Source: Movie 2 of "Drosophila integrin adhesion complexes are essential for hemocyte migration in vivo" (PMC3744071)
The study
The authors film hemocytes (fly immune cells) of the dorsal patches, groups of cells under the dorsal epidermis, in living Drosophila pupae, and test what integrins and other adhesion-related proteins do in their behaviour.

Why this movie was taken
It compares wild-type hemocytes (left panel) with hemocytes homozygous for mys1, a mutation in myospheroid, the βPS integrin subunit (right panel). The clones were made by MARCM, so only a few cells (at most three in the selected region) carry GFP, driven by a hemocyte driver (hml); the rest of the animal is phenotypically wild type. GFP is shown in grey. The red, green and blue dots mark the tracked centre of each cell, and the lines of the same colour are its track. No wound is made. Confocal imaging through the pupal cuticle, one frame per minute. The printed clocks, apparently hours:minutes after pupa formation, run 03:21 to 03:33 (left) and 03:07 to 03:19 (right), 12 min each. Scale bars 10 µm.

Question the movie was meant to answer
How do the shape and position of wild-type and mys1 mutant hemocytes change over time, and do the two differ?

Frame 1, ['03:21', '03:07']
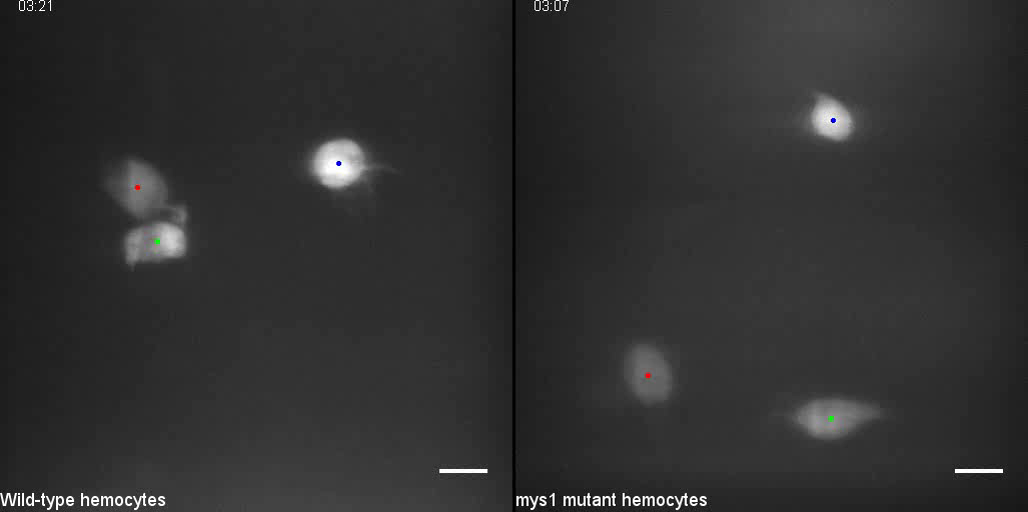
These are hemocytes, most likely macrophage-like plasmatocytes, resting in the dorsal patches beneath the pupal epidermis. Such cells normally attach to matrix and neighbouring surfaces while actin pushes out protrusions. Integrins, αβ heterodimers, couple matrix outside to actin inside through adaptors such as talin, so they can both anchor a cell and give it traction. Losing βPS could therefore reduce spreading and crawling, or instead release a tethered cell. MARCM makes this a test of the hemocyte's own integrin, since the labelled mutants sit in an otherwise phenotypically wild-type animal, among neighbours that carry no GFP and cannot be seen. No wound is calling them, so the movie probes resting behaviour.

At the start, the wild-type cells already vary in shape. One is a compact, round body about 10 µm across with fine processes on one side, while two others lie close together, one of them angular, with a small protrusion in the gap between them. The mutants are well separated: one is a smooth oval, one has a short point, and one is a spindle with tapered ends, so cells in the mys1 clone can still be elongated. Differences in GFP brightness may reflect depth or expression and say little about adhesion. Without tracks yet, nothing can be said about motility.

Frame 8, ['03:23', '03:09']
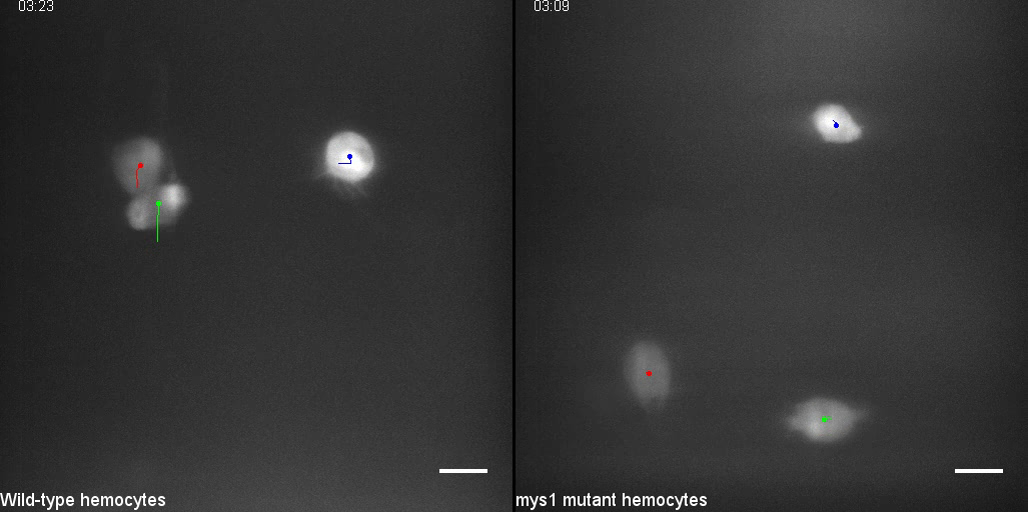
The wild-type hemocytes are moving without any wound to call them, while the mys1 cells mostly change shape in place. In two minutes the angular wild-type cell advances about 8 µm and its dimmer neighbour nearly 5 µm in roughly the same direction. The angular cell first extends along its neighbour's flank, then becomes two-lobed and presses against it, so the protrusion seen earlier in the gap was probably its own. The round cell shifts only 2–3 µm, and its fine processes now lie on a different side. These unequal steps argue against simple tissue drift, although a small shared component is possible.

The mutant centres move about 2 µm or less. Yet the spindle shortens its longer tip and rounds up, and the small cell changes where it is pointed, so their cytoskeleton remains active. Weak integrin traction could explain shape change without travel, but two minutes and three cells per genotype cannot establish that.

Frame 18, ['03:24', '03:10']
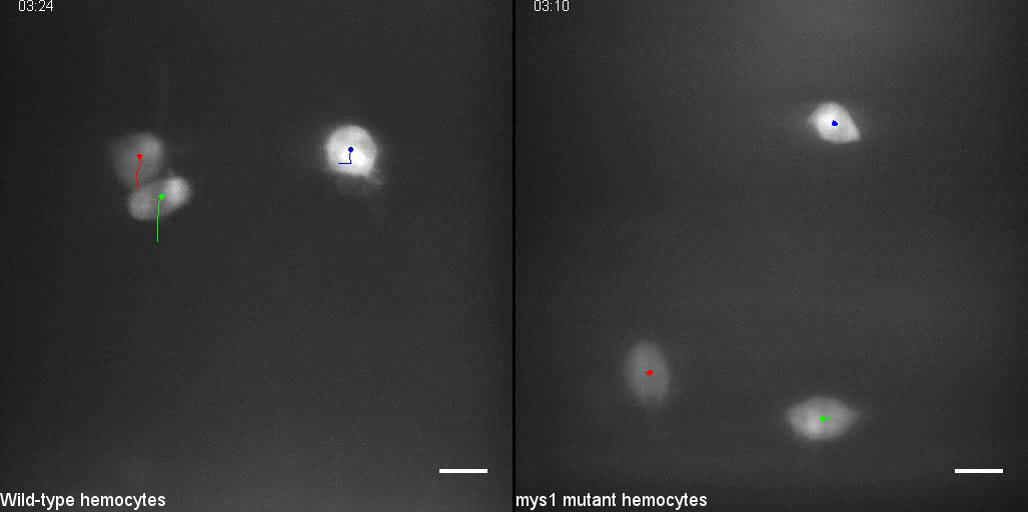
All three wild-type hemocytes step the same way this minute, by roughly 1.5–2 µm each. Such matched steps could come from a shared tissue shift, though that cannot explain the shape changes. A very faint strand ahead of the dimmer cell of the pair hardly moves while that cell advances along it, which argues against a shift of the whole field; whether the strand is the cell's own process or a structure it follows is unclear. The two-lobed cell fills in its waist and becomes a smooth, short rod lying obliquely against its dimmer neighbour, probably as cortical actomyosin and the membrane between the lobes rearrange. The round cell carries a faint, veil-like fringe and a short spike, mostly on the side facing away from its movement. This could be a thin lamella or trailing membrane still attached to the substrate; the frames do not separate these.

The mys1 centres move about 0.5 µm or less. The spindle's longer tip draws in by another micrometre or so, while the small cell keeps its tapered end. Remodelling thus continues with little displacement, which fits reduced traction.

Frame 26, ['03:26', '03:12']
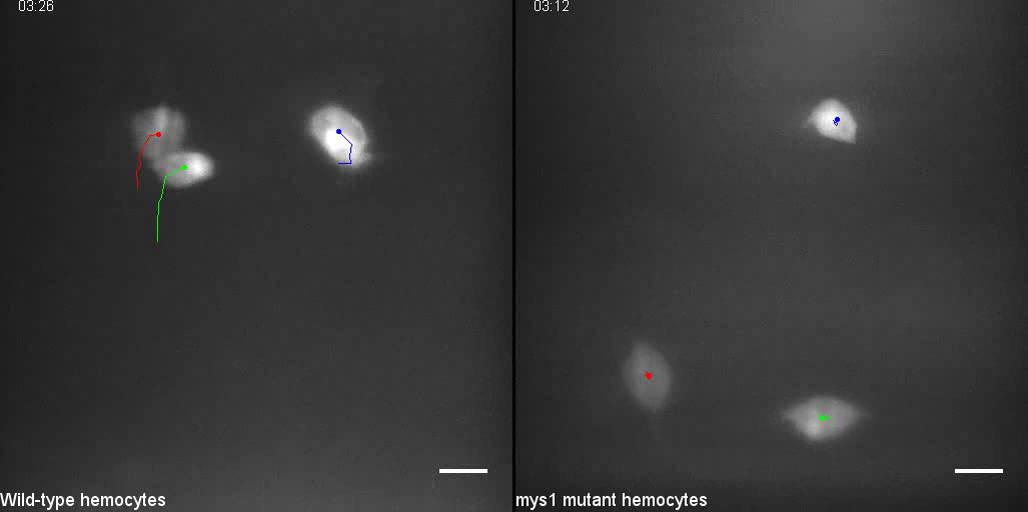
The wild-type hemocytes still share a heading in the first of these two minutes but part in the second, so they are probably crawling individually. In the first minute the touching pair travels over 4 µm each while the round cell moves only about 1 µm the same way; a common drift would have carried all three equally. In the second, the lower cell of the pair turns sideways toward the lone cell, whose own new path slants toward the pair. Each covers roughly 4 µm, and their centres close from about 40 to 33 µm. The lower cell is pinched at the waist, then becomes an ovoid with its brighter, probably thicker, end leading. The pair stays in contact, although pushing or pulling between them cannot be excluded. The formerly round cell elongates along its new path, with a faint broad veil ahead, probably a thin lamella, and a small fringe at the rear, as expected if actin drives the front forward while the rear contracts and detaches.

The mys1 centres still move 1 µm or less. The smooth oval draws out tapered ends and a faint thread, and the small cell gains a second point. Protrusion thus persists without βPS, consistent with weak conversion of protrusion into travel.

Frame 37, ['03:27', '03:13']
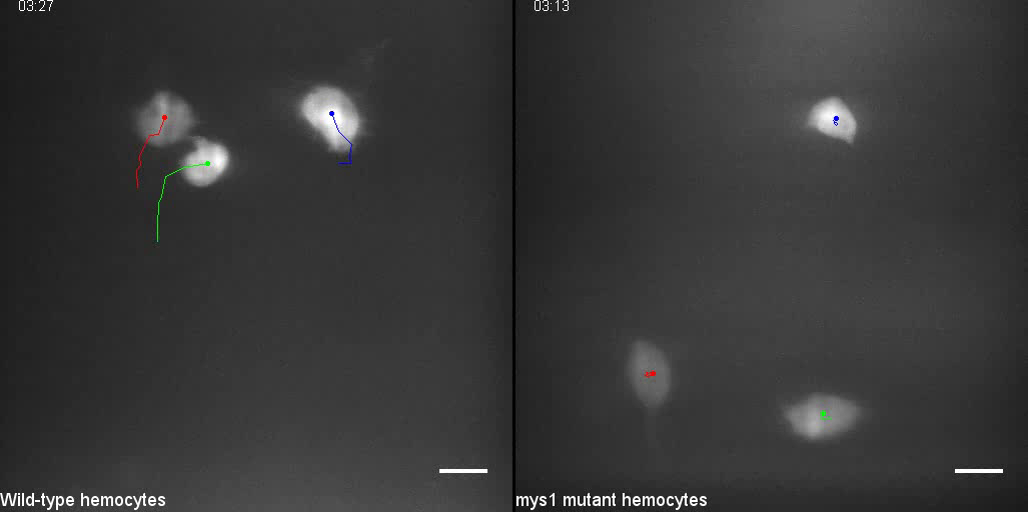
The wild-type pair is coming apart, so their contact was probably loose and each cell can crawl on its own. The brighter cell travels nearly 5 µm sideways, toward the lone cell, while its dimmer neighbour moves almost 4 µm at a steep angle to it, and their centres part from about 9 to 13 µm. Both round up, and their broad contact shrinks to a small hooked process on the brighter cell that still points at the neighbour. This could be a last adhesion under tension or a new protrusion. Fly embryo hemocytes actively repel one another after their lamellae touch (PMC4398973), and that may be happening here, although this pair had stayed in contact for minutes. The lone cell travels about 4 µm more, with a broad front and tapered rear, the polarity expected of forward actin-driven spreading and rear contraction. A faint wisp beyond it could be a thin process or another cell out of focus.

The mys1 centres still shift by about 1 µm or less. The oval's thread persists and may reach slightly farther from the body. If it is a stretched attachment rather than a protrusion, some adhesion persists without βPS, so these cells may be held in place as well as short of traction.

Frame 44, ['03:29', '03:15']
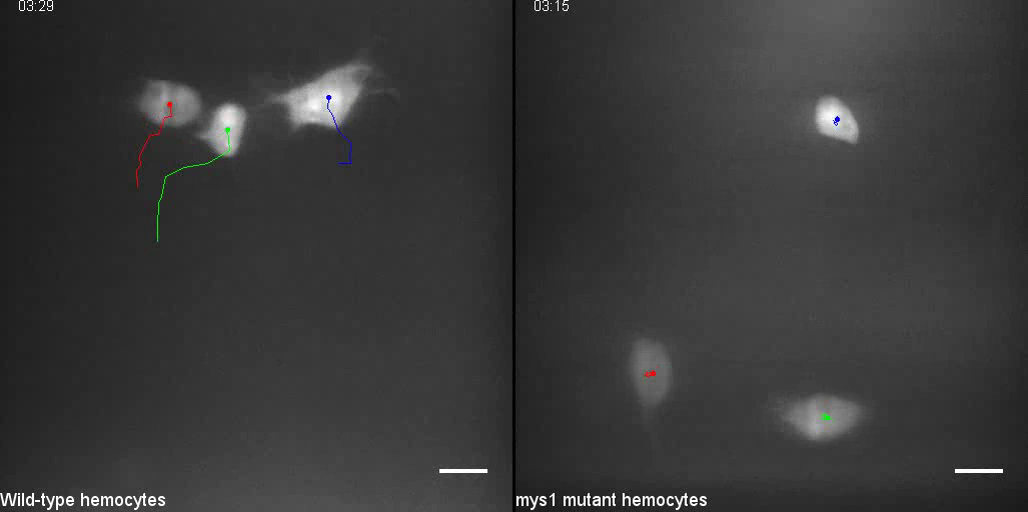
Two wild-type hemocytes now meet: the brighter cell of the pair crosses toward the lone cell while the lone cell sends a process out toward it. The free space between them shrinks from about 15 µm to a micrometre or less at the faint process tip, so they probably touch, unless the two lie at different depths. The lone cell meanwhile exchanges fast travel for spreading. It fans into a triangle, then draws in its tapered rear and stretches across its former path with branched processes at both ends. Its centre slows from about 4 µm per minute to about 1.5, then 2 µm, as expected if opposed adhesions pull against each other. Its far end now reaches the earlier wisp, so that was probably this cell's own thin process.

The brighter cell covers roughly 5 µm, then turns and elongates for another 4 µm, running alongside the process tip. Its hook disappears and it stays about 13–14 µm, centre to centre, from its former partner. All three cells share the final minute's direction, so drift could add to that step but not to the closing gap.

The mys1 centres again move 1 µm or less. The small cell smooths one point away, and the oval's thread persists without the body following it.

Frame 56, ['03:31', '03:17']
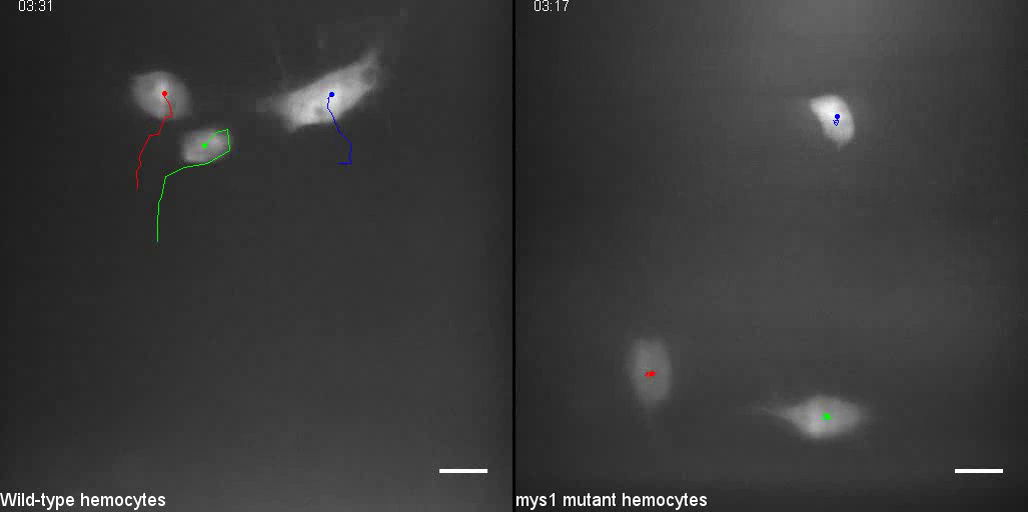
The brighter wild-type hemocyte turns back after meeting the lone cell's process, as expected of contact repulsion. It covers about 2.5 and then 4 µm, recrossing its own track, and the space between it and that process reopens from a micrometre or less to about 8 µm. In fly embryos, hemocytes whose lamellae overlap couple their actin networks, retract and move apart within minutes (PMC4398973). No actin or adhesion is marked here, so a chance turn remains possible. The cell retreats toward the side that bore a small pointed process, so that process probably became its new front. It also dims and shrinks in outline, possibly by rounding or moving deeper. Its former partner moves about 2 µm at a wide angle to it and then nearly stops, opening a thin gap. The lone cell barely advances yet stretches longer and narrower, with faint sheets and threads beyond it, consistent with opposed adhesions holding it out. One cell reversing while another stays put cannot be drift of the whole field.

The mys1 centres stay within about 1 µm. The spindle grows a long tapered process from the end opposite its earlier long tip, and the small cell gains new corners, without travelling. The oval's thread fades without its body recoiling, which makes a tension-bearing tether less likely, although the thread may have left focus.

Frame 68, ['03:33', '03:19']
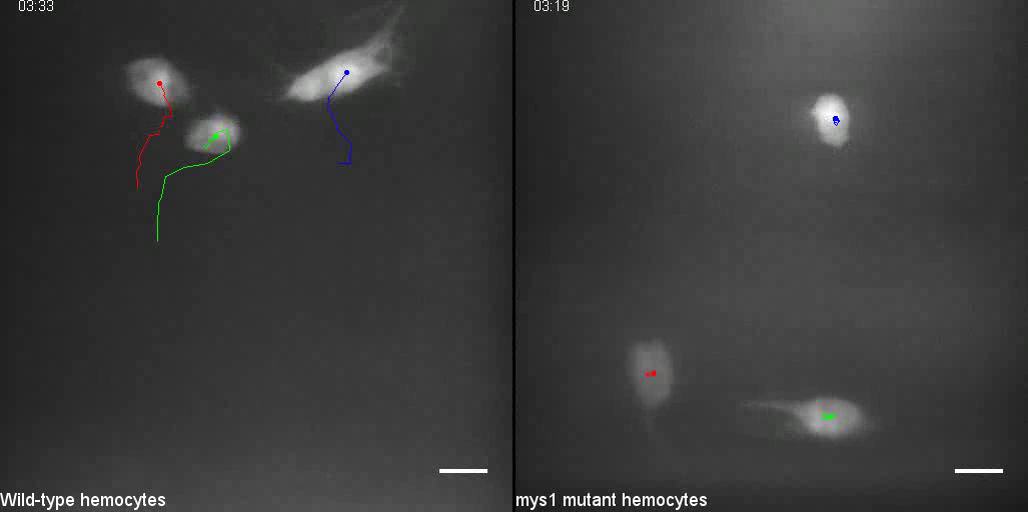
The lone wild-type hemocyte turns spreading back into travel, probably because adhesions at one end let go. Its end nearest the pair, the end that had met the brighter cell, draws in and tapers while the opposite branched end stays extended, and its centre moves about 2, then 3.5 µm toward the branches. It thus leaves the site of the encounter, which fits a delayed half of the same repulsion, although spontaneous rear release would look alike. The pair barely moves at first, then its cells shift about 2 and 3 µm. The brighter one takes nearly the lone cell's heading and the dimmer one diverges by some 60°, so drift can explain only part of these steps. The cell that had dimmed brightens and enlarges again, suggesting a change in depth or spreading.

The mys1 spindle thins and lengthens its process by about 2 µm and the small cell becomes slightly rounder, yet centres stay within about 1 µm. The oval's thread is visible again, so its fading probably was not detachment, and a tether stays possible.

Over 12 minutes, wild-type cells end roughly 19–25 µm from their starts, mutants about 1 µm. This supports βPS acting within hemocytes to turn shape change into travel, though three cells each cannot distinguish lost traction from excess anchorage.

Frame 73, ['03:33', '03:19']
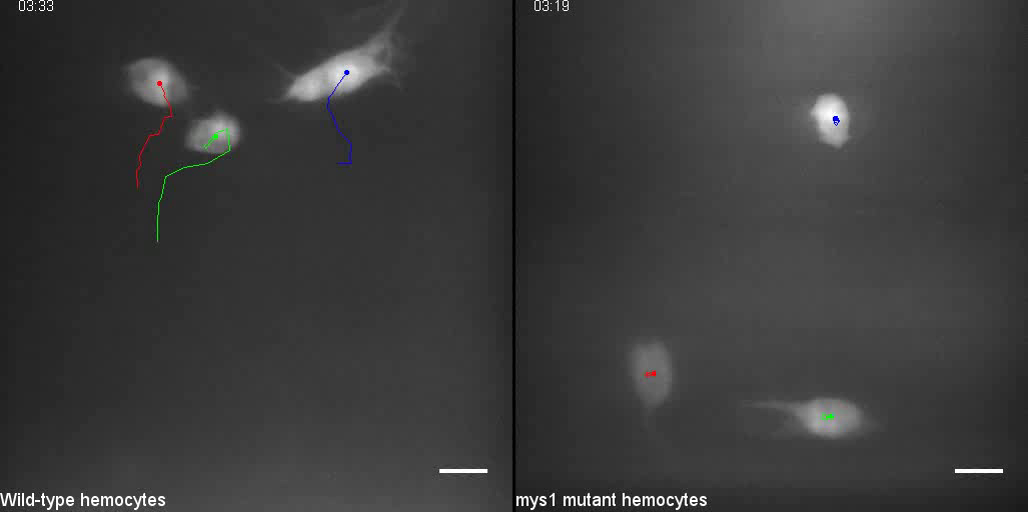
No new biological time passes here: both clocks still read 03:33 and 03:19, and the cells and track ends have not moved. The slight differences in the fineness of processes and outlines come from the repeated image and are not remodelling.

The completed tracks let the cells be judged against one another, which no shift of the whole field can alter. All three wild-type cells end displaced in broadly the same direction, so a shared cue or some tissue drift could account for part of the 19–25 µm. Yet the brighter cell of the pair and the lone cell closed from about 42 to 22 µm and then parted again to 31 µm, and the pair's own spacing ranged from 9 to 16 µm. The wild-type hemocytes therefore crawl independently whatever the field does. The mys1 cells keep every spacing to within about 3 µm while they reshape in place. This favours a need for βPS within the hemocyte for effective travel, probably through matrix traction, although the matrix itself is not seen.

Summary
Hemocytes crawl by pushing out actin-driven protrusions, gripping their surroundings partly through integrins, and contracting and releasing the rear. The actin, adhesions and matrix are unlabelled here, so their roles are inferred. Without any wound, the wild-type cells keep moving and changing shape. From 03:21 to 03:26 two neighbours advance in contact, and by 03:27 they lose their broad contact. The brighter one crosses toward the lone cell, whose outstretched process reaches it, or nearly so, at 03:29; it then turns back by 03:31. The lone cell is round until 03:24, elongates and travels by 03:27, spreads and slows until 03:31, and draws in the end nearest the pair while moving away by 03:33. The wild-type cells end about 19–25 µm from their starts. The mys1 cells also remodel: the spindle draws in its longer tip by 03:10 and grows a long process from the opposite end from 03:15, the oval bears a thread from about 03:11, and the small cell repeatedly changes its points. Yet they end only about 1 µm from their starts, so their shape changes rarely become travel.

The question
The movie answers partly. The difference in position is clear: wild-type tracks lengthen in every interval, while mys1 tracks stay as tight knots through 03:19 (03:24/03:10, 03:27/03:13 and 03:33/03:19). It survives any drift of the field, because distances between wild-type cells change by up to 20 µm while those between mys1 cells stay within about 3 µm. Shape differs in degree. Wild-type cells shift between round, polarised and broadly spread with branched ends (03:24, 03:27, 03:31), whereas mys1 cells alter tapered processes around largely stable bodies (03:10, 03:17, 03:19). This supports a need for βPS within hemocytes for effective migration. It cannot separate lost traction from excess anchorage, and with three cells per genotype the size of the effect remains uncertain.

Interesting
The brighter cell and the lone cell approach from about 42 to 22 µm, meet at a thin process at 03:29, and part again; first the brighter cell retreats, then the lone cell withdraws its near end (03:29–03:33). Embryonic hemocytes repel one another in this way after their lamellae overlap (PMC4398973), and that repulsion is defective in embryos lacking myospheroid (PMC4194352). The sequence is clear, but contact and repulsion are a moderately confident guess from one encounter. The mys1 cells stay over 35 µm apart, so this movie cannot test their repulsion. Imaging microtubules and actin during such meetings would.

The three wild-type cells end displaced in a similar direction. A faint strand ahead of the dimmer cell shifts by under 2 µm while that cell advances about 15 µm (03:21–03:27), which argues against bulk drift, though the strand's identity and depth are unknown. A common guidance cue is possible. Labelled epidermal nuclei or matrix would provide a reference.

The mys1 oval keeps a thread, and the spindle grows a process, without their bodies following (03:11–03:19). Protrusion therefore continues with reduced or absent βPS, though residual protein is possible. The processes may be weak protrusions or tethers made by other adhesion proteins. I am confident they occur, but not about their nature. Laser cutting would reveal tension through recoil, and βPS staining or rescue would test the integrin's role.

